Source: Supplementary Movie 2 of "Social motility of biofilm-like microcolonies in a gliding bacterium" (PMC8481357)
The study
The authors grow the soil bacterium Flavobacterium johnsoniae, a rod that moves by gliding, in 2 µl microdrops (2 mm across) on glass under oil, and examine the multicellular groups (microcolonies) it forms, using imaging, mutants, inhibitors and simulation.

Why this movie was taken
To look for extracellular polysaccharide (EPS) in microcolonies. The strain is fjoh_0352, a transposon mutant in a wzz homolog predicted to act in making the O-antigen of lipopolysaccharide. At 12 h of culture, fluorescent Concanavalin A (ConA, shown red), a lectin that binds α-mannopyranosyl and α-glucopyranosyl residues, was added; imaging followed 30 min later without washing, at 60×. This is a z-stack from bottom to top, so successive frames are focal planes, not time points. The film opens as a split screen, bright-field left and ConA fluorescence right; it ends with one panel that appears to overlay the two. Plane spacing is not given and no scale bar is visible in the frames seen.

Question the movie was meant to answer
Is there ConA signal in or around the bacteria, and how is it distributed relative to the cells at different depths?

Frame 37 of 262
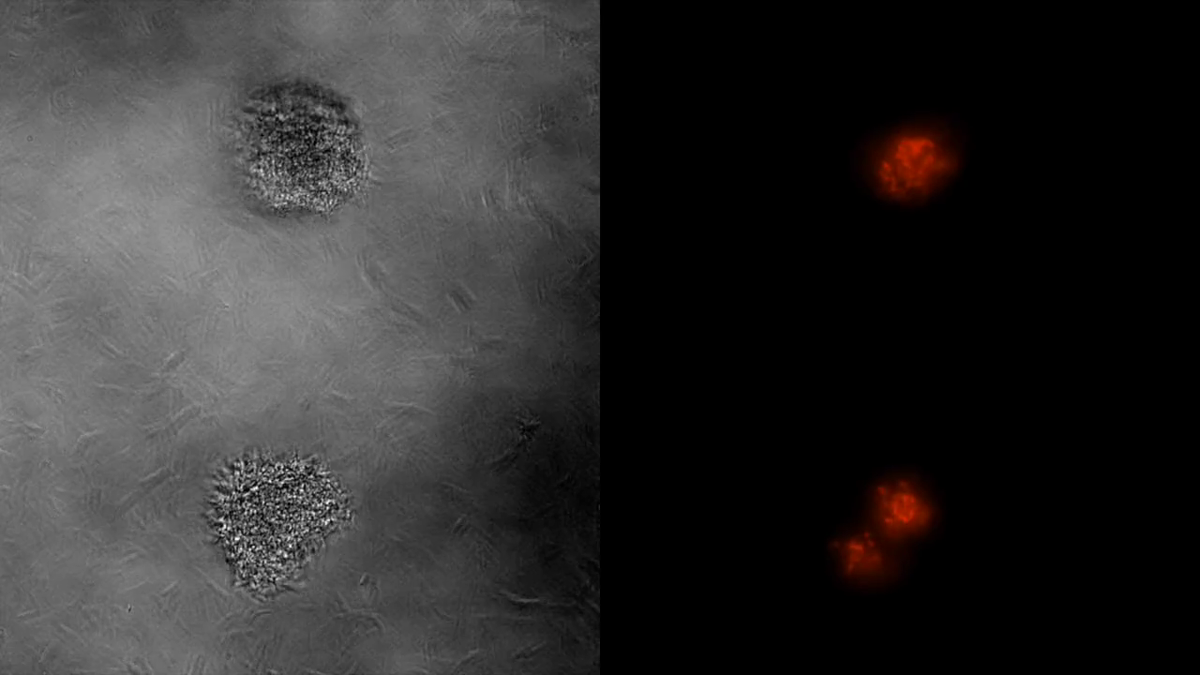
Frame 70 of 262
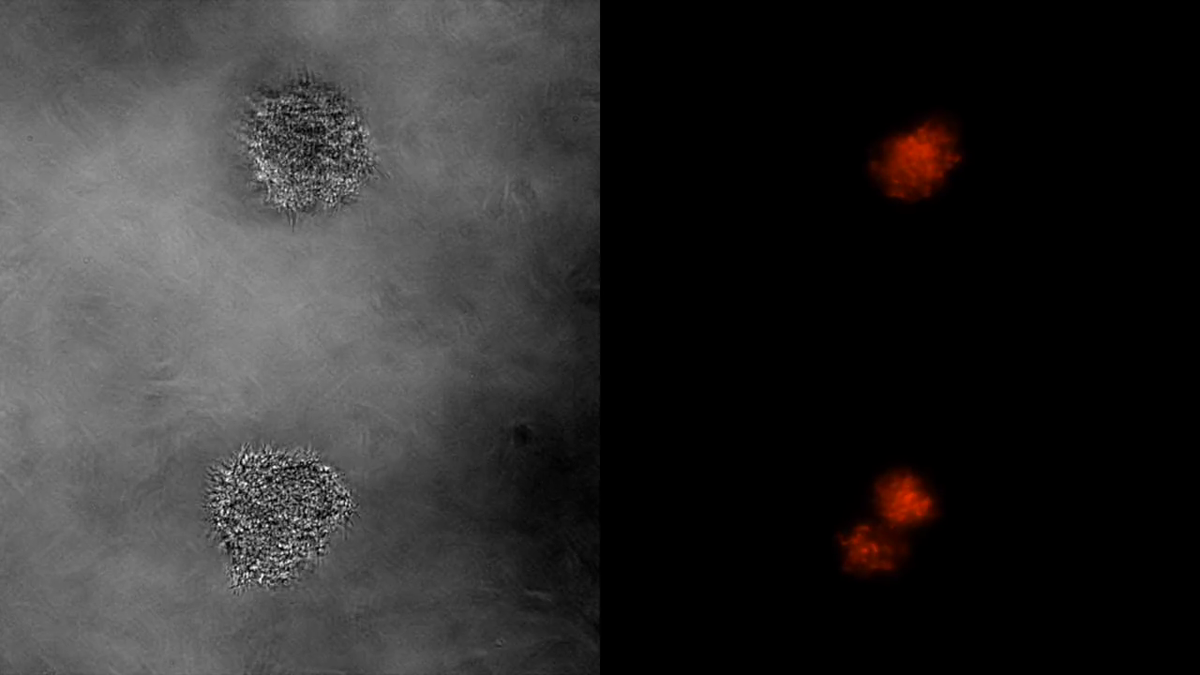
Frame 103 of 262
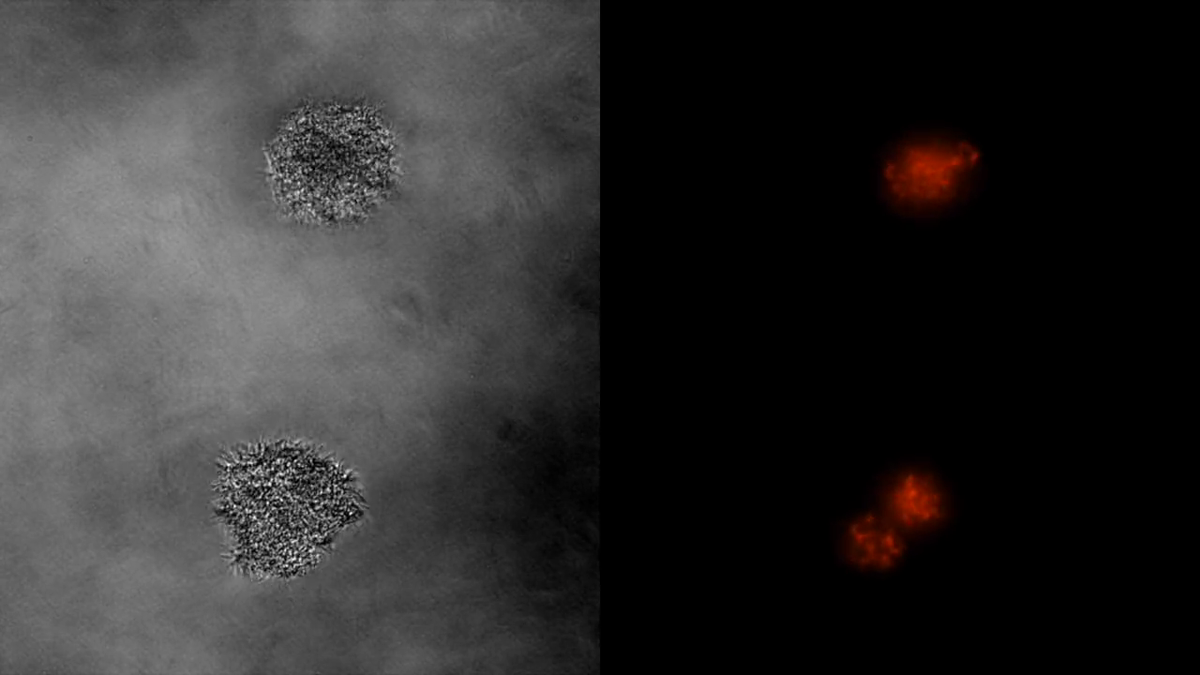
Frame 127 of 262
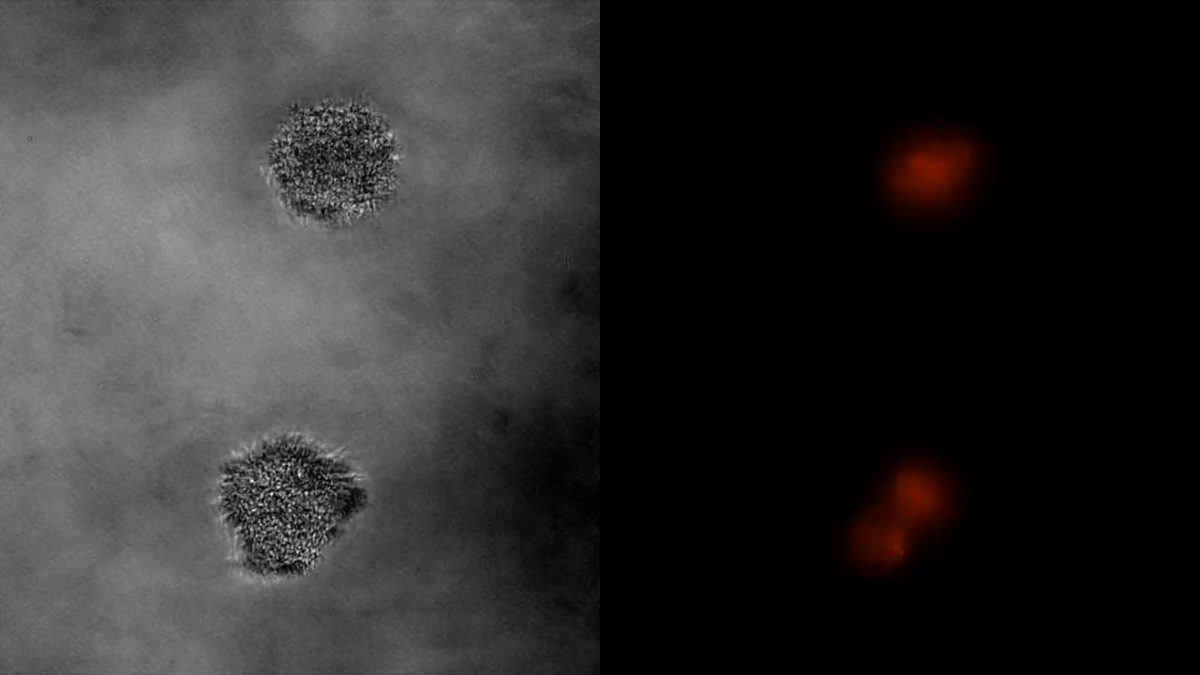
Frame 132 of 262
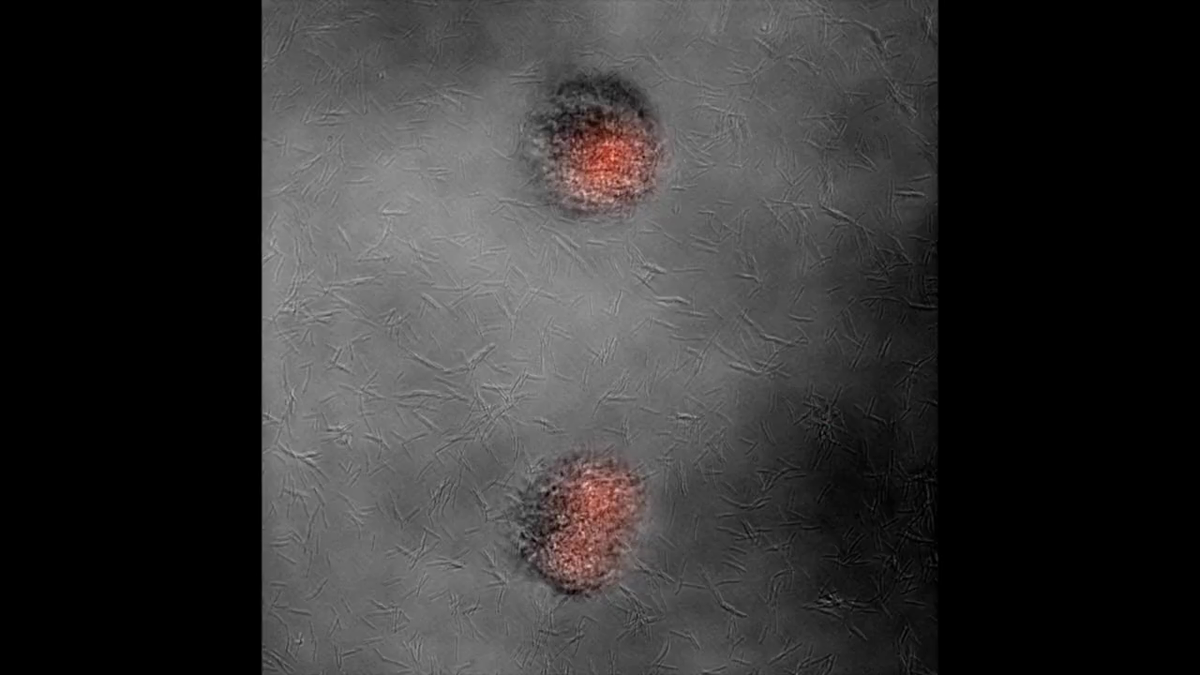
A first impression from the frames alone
One cell mass holds two separate sugar cores, each in its own bulge. Seen in frames: the deposits stay separate over most planes (37-118, 162-250), with largely unlabelled cells between them, and each lies in its own bulge. They run together only as haze at the lowest and highest planes. Established from the companion film of this strain: two microcolonies can meet and fuse. Inference: cells may join into one mass while the matrix cores do not mix, so core number could record how many groups merged. Two secretion sites, or one core splitting before colony fission, would look the same here.

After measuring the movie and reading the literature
Two sugar cores inside one bacterial colony
One of the two gliding-bacteria colonies in this film holds two separate sugar-rich cores, which the source paper already reports from this film, draws in a figure and attributes to colonies merging.

The test this idea needs, following ConA-stained cores through a merger, exists in no movie of the paper as described. The cause of the two cores is therefore untested here.

Flavobacterium johnsoniae cells gather into rounded, moving microcolonies whose interior binds the lectin ConA. The first reader saw two deposits in one mass. They are there in 1 of the 2 colonies in view: two maxima in 22 of 22 planes, against one in 22 of 22 for the neighbour. Mid-stack the light between them falls to 36-43% of the weaker maximum. The red is not clipped and the panels are registered. Separation is not absolute. By threshold the cores are two objects in 4 to 17 of 22 planes, depending on the cut, and at some planes the gap holds more light than haze predicts. A faint bridge remains possible. The later frames replay the same planes.

The claim that each core fills its own bulge is not confirmed. The outline is as convex as that of the one-core colony. About a third of the deeper part of the mass has almost no ConA signal, more than in the neighbour, mainly at the upper left. That weighs against core number as a count of merged groups.

Merging before the cores fuse is the best explanation, about 65%. One pair of microcolonies joins in Movie 10 and its outline smooths while still elongated. Colony number falls in Movie 4, and two wild-type neighbours in Fig. 1e have one core each. My attempt to count merges against splits in Movie 4 failed: the results changed with threshold, and in one setting splits outnumbered merges. A dividing core or two independent cores stay open. Staining is weakest at the rim of both colonies, so simple failure of ConA to enter is unlikely.

The paper already reports this. The Results cite this film for 'multiple, separate EPS cores', 'the result of multiple merging events'. Fig. 2a draws two one-core colonies merging into a mass with three cores, and labels it with this movie. The reply to reviewers repeats it. I found no core count or tracking. In Neisseria gonorrhoeae, two-colour microcolonies merge with a mostly flat contact region and a less motile core, a related precedent without a sugar core.

The finding is a correct sighting, with an overstated shape claim, of what the authors made the film to show.

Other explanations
(1) One core dividing, or a colony starting to split: about 15%. For: splitting is a category in the paper's tracking; excess light lies between the cores in some planes. Against: no clear fission seen, but my split counting was unreliable.
(2) Two cores arising independently in one mass: about 13%. For: large coreless region and off-centre cores. Against: the other colony here and both in Fig. 1e have one core, only 3 colonies.
(3) One connected core with a faint neck: about 5%. For: cores join in 18 of 22 planes at a 25% cut and excess light at frames 52, 76, 88. Against: deep mid-stack valley, 0.36-0.43.
(4) Uneven ConA penetration: about 2%. In both colonies red rises from 0.02-0.06 in the outer 10 px to 0.28-0.54 at 20-40 px, the opposite of a dye that fails to enter; this does not exclude patchy entry or loss of light.
Clipping and misregistration are rejected.

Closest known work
PMC8481357 (source, passages and Figs 1 and 2 opened): same film, same observation, same merging explanation, drawn in Fig. 2a. No core counts or fate found.
PMC6224386 (Neisseria gonorrhoeae, opened at passages): differently coloured microcolonies merge with a mostly flat contact region, motile outer cells and a far less motile core; gap smooths in minutes, rounding takes half an hour to more than an hour. Same idea of interiors staying apart; differs in pili, organism and no sugar core.
PMC10936215 (F. johnsoniae colonization, opened at passages): zorbs merge and have an EPS core; matched passages mention no multiple cores.
PMC7918930, PMC8269157 (F. johnsoniae spreading biofilms): openings only.
Left as new: only the measurements here, on one colony, of the valley, the outline and the coreless region.

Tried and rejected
Notched outline as a sign of two bulges: solidity no lower than in the one-core colony. A fully empty gap: excess light in some planes, and threshold-dependent separation. Frames 162-250 as a repeat: replay of the same stack. Core number as a count of merged groups: coreless region and no history for this colony. Counting merges and splits in Movie 4: tracker unreliable, discarded; an earlier run returned nothing. My earlier statement that merging dominates in Movie 4 is withdrawn; only the fall in colony number is kept. Absolute red amounts not used, because lookup tables were normalised.

